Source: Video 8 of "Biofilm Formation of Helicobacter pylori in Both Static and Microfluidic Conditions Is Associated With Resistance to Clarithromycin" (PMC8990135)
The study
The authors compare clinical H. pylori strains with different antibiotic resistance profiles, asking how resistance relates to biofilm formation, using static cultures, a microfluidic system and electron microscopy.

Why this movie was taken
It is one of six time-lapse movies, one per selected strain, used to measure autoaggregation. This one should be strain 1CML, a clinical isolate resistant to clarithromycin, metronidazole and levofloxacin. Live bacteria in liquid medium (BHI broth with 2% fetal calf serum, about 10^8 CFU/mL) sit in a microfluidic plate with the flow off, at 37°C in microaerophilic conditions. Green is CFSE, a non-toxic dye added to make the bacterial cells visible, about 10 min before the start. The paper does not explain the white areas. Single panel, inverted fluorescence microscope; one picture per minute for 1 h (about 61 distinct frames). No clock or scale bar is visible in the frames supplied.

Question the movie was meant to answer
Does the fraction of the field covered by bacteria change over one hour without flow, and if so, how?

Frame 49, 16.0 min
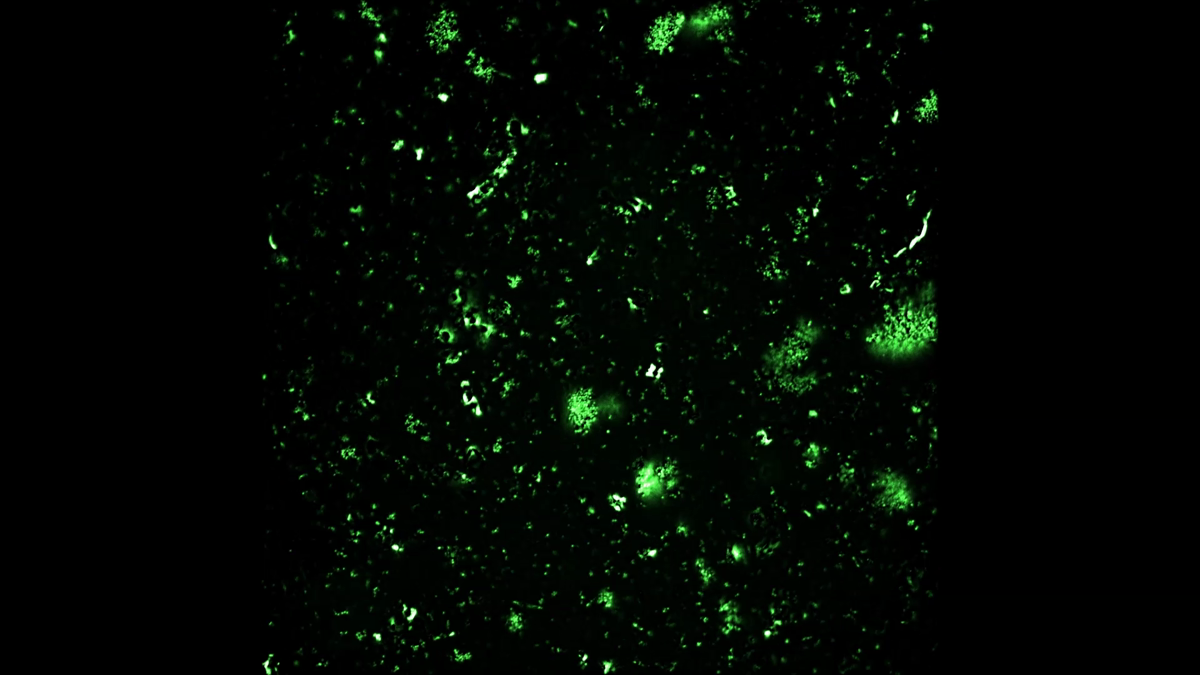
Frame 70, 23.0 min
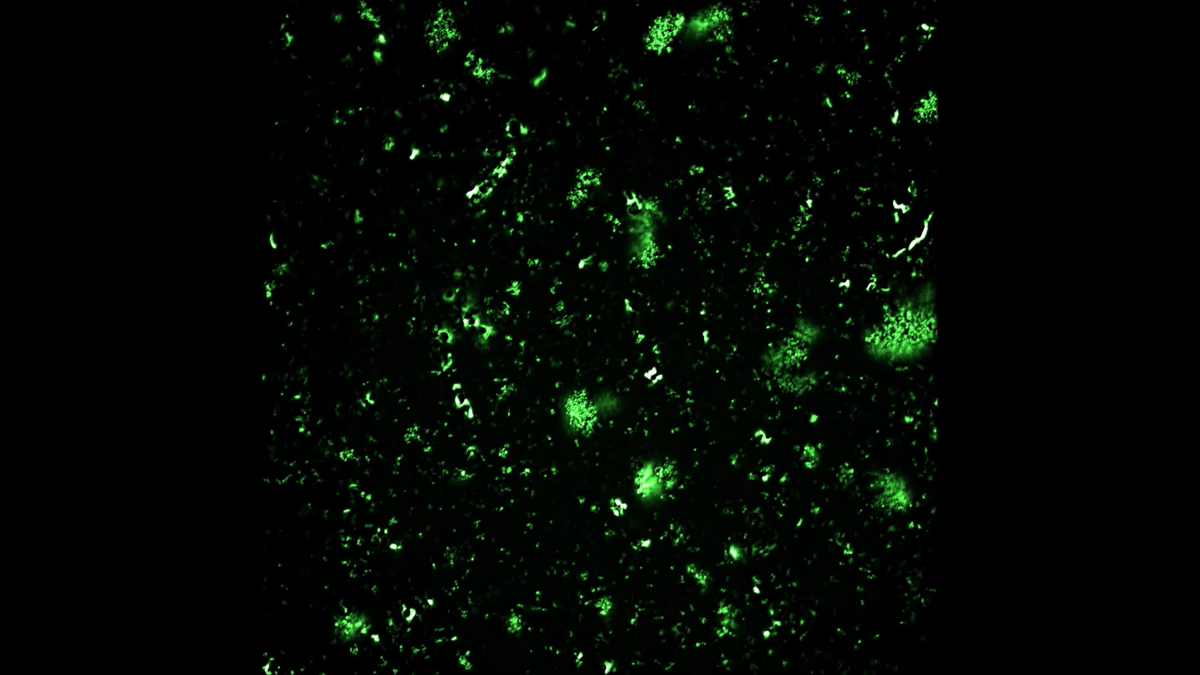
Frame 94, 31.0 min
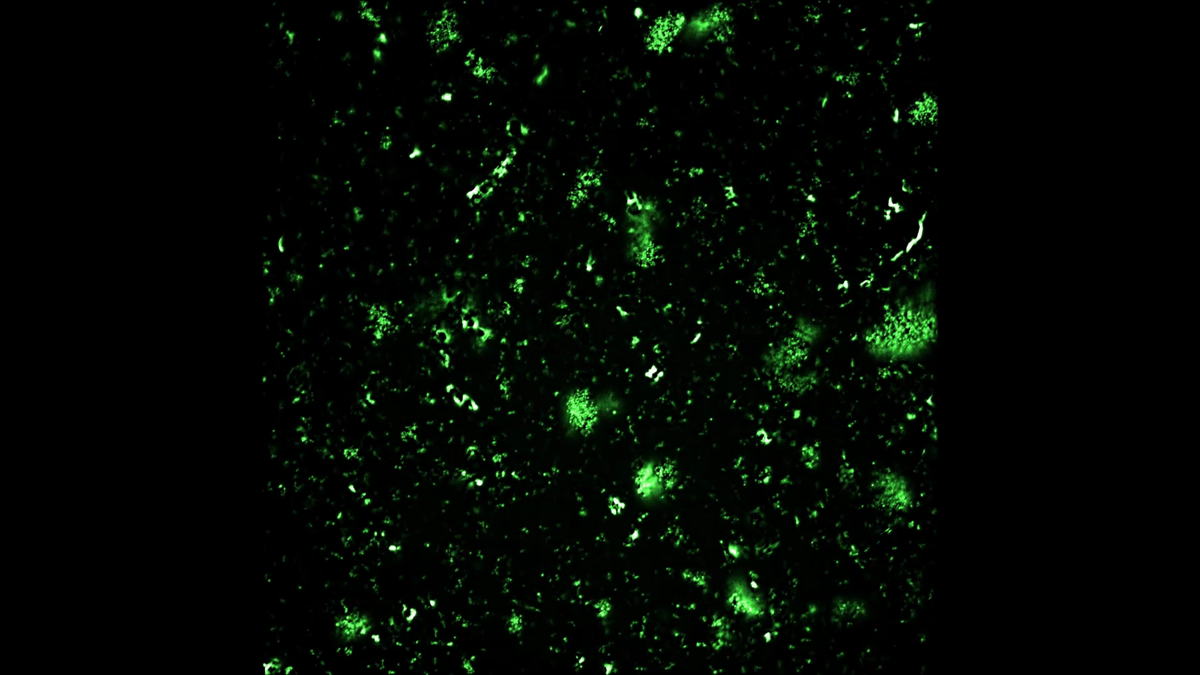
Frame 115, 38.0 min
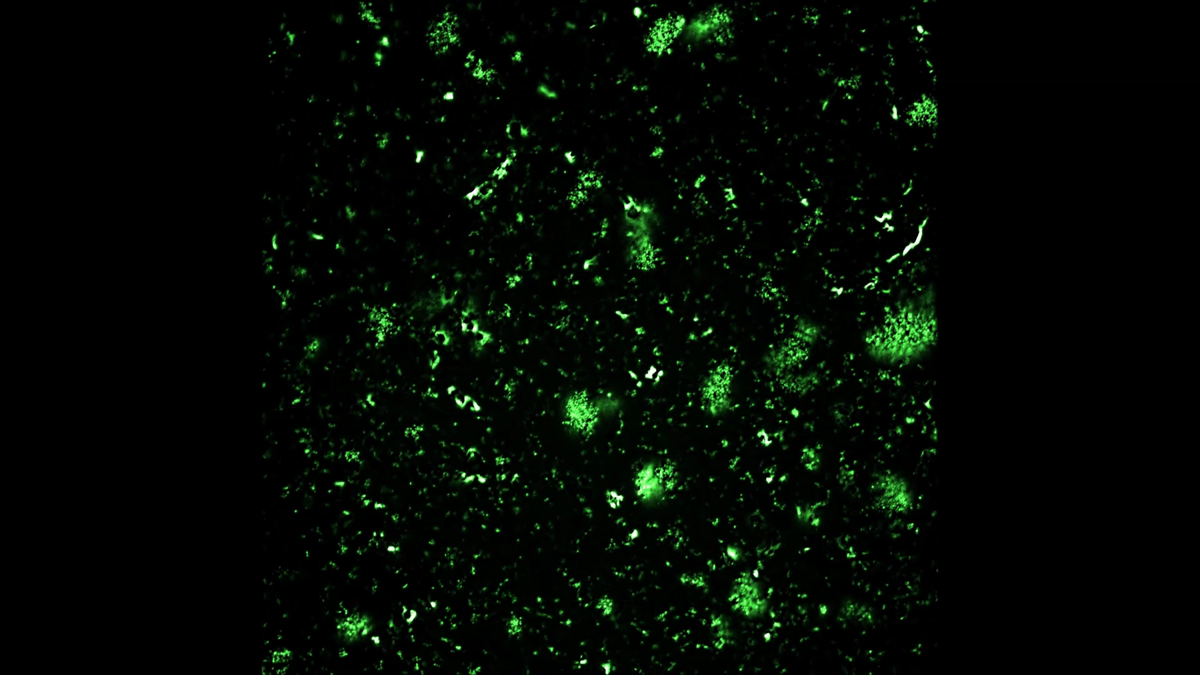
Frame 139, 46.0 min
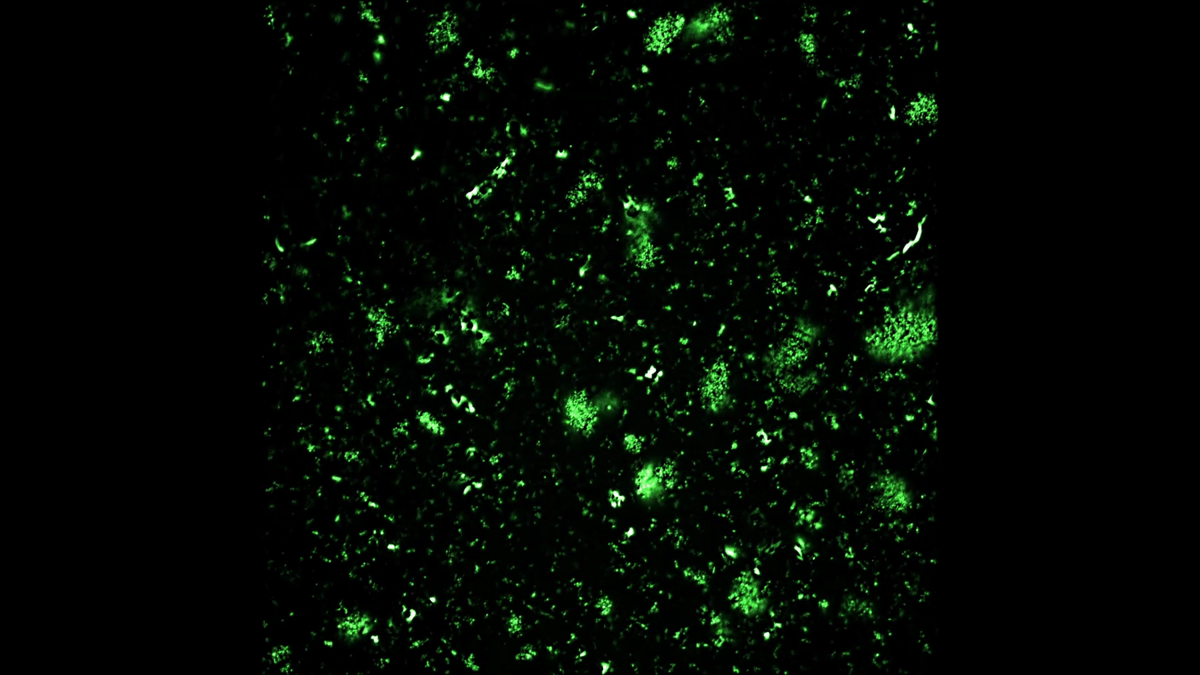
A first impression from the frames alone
Large aggregates keep landing late, which simple size sorting by sedimentation would not predict. Seen: large clumps land at about 7 min but also at 17-20, 30 and 37 min, interspersed with small groups and single cells. Established: in still liquid of uniform starting composition, larger and denser aggregates generally sink faster, so they should dominate early. Inference: some aggregates may still be growing in suspension during the hour, which would be the autoaggregation the assay intends to measure. Other routes are a loose, slow-sinking structure, release from a wall or channel roof, or slow convection. The sample of large landings is small.

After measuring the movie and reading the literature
Ready-made bacterial clumps keep sinking for an hour
Large clumps of the stomach bacterium Helicobacter pylori do land as late as 36 minutes into this movie, but they come down ready-made and large landings become rarer with time in the three strongly clumping strains (24 in the first half, 6 in the second), so late arrival is compatible with ordinary settling and is not evidence that clumps grow in suspension.

What cannot be tested comes first: there is no z-stack, no fixed-cell control and no record of the liquid above the floor, so the movie cannot show where a clump was made. What can be asked is whether late large landings need an explanation beyond settling.

They do happen. Movie 8 holds 61 distinct pictures, with large clumps landing at 6-7, 17-19, 29-30 and 36-37 min. In 8 of 8 landings displayed, the clump comes from out of focus to sharp within a minute or two while cells around it stay sharp. In 5 of 5 measured, brightness then stays level or falls slightly. They arrive finished.

The inference rests on a mistaken premise. From an evenly mixed column, every size lands at a steady rate until its supply runs out; settling by size makes large clumps run out first, not all land first (model in PMC3012653). In the three strong producers large landings do fade: 24 in the first half and 6 in the second, against 309 and 265 for the smallest (p=0.005). Movie 8 alone gives 4 and 1, too few. Nine large clumps were already down in movie 8 at the start.

Several results count against a clean sorting story. Landings of 400-800 px do not decline (30 to 26), and once the first 8 minutes are dropped the large-clump trend (14 to 5) no longer differs significantly from the smallest class (p=0.10). Crowding lowers both detection and measured size late on, so the finding that later clumps are smaller is weak evidence. The one large clump landing in the weak strains comes at 51 min. I therefore put settling of ready-made clumps at about 0.65, and leave growth in suspension at 0.15.

A deep layer is inferred: with assumed densities, a loose 30 um clump needs about an hour or more for 10 mm and under a minute for a shallow channel. The paper put 1 mL in wells without flow, and a later version of the assay by the same group images wells directly.

The paper plots rising coverage and calls it autoaggregation; it does not give landings by size. A review already says that such assays mostly measure aggregation that has taken place before (PMC6605025). The result is thus a caution about reading this assay, seen in one field per strain, and not a new behaviour.

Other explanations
1. Growth in suspension during the hour, about 0.15 as main cause of late arrivals. Simplest prediction, larger or commoner late clumps, is not met: size against time among landings >=400 px is negative in V8 (n=12) and V9 (n=18), not significant in V10 (-0.19, n=56), V6 (-0.60, p=0.07, n=10) and V7 (+0.30, n=5); V5 is -0.89 (n=5). For it: steady 400-800 px landings, and V7's largest clump landing at 51 min. Growth combined with depletion of clumps would also give few late large ones, so it is not excluded.
2. Release from wall or roof, or disturbance, about 0.1. V8 landings pair up at 17-18 and 29-30 min, but burst test is negative in V8 (variance/mean 1.07, p=0.31) and positive only in V10 (1.47, p=0.014; 1 of 6 movies). Roof never imaged.
3. Convection or sideways drift, about 0.1 (possibly together with settling). Little sideways motion in the last minute in V8; motion higher up is unseen. In V6 and V10 some clumps shift or change shape after landing.
4. Assembly on the floor: not seen in the 8 landings displayed.
5. Focus, display or splice artefact: not supported.

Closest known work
Nearest, opened: PMC6605025 (review). It says such assays are formally sedimentation assays that in most cases 'measure aggregation that has already taken place', and that aggregates can form in suspension and then settle to start biofilm. Same: the explanation. Differs: turbidity at the tube top, no landing counts by size. What is left as new is only a per-size landing count for H. pylori, from one field per strain.
PMC11513322 (same group, 2024; opened): same 1-h CFSE coverage assay in 12-well plates, sizes measured at the end and z-stacks of 50 um after 1 h. Differs: no arrival time by size in the passages read.
PMC3012653 (ISDD; opened): settling of particles and agglomerates from a uniform column. Differs: not bacteria.
Not opened, search abstracts only: PMC4774936 (simulated biofilms from preformed aggregates); PMC5056481 (motility- and chemotaxis-driven E. coli autoaggregation).

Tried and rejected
Against my reading: no decline at 400-800 px (30 to 26); loss of significance against the smallest class when the first 8 min are dropped (p=0.10); no significant decline of >=800 px within V8 alone (p=0.33); late V7 clump. The smallest class is not exactly flat everywhere: V10 224 to 181 (p=0.05 against constant), V5-V7 221 to 243 (p=0.04). Detection is imperfect: medium clumps in V10 recalled 0.93 at 8 min and 0.73 at 52 min, so part of V10's decline is crowding; the size measured for one and the same pasted clump also falls with crowding (>=800 px: 0.65 to 0.40 in V10, 0.78 to 0.58 in V8), so the smaller late sizes and some of the large-clump decline are partly measurement. Correcting for that would weaken, not reverse, 24 to 6. Threshold 25 or 50 keeps the pooled direction for >=800 px, but V8 is 1, 3, 1, 1, 0 and 1, 1, 1, 1, 0. Support from weak strains, which I had not used: 150-400 px 88 to 49. Burst clustering tested, negative in 5 of 6. Not done: absolute settling speed (no scale).

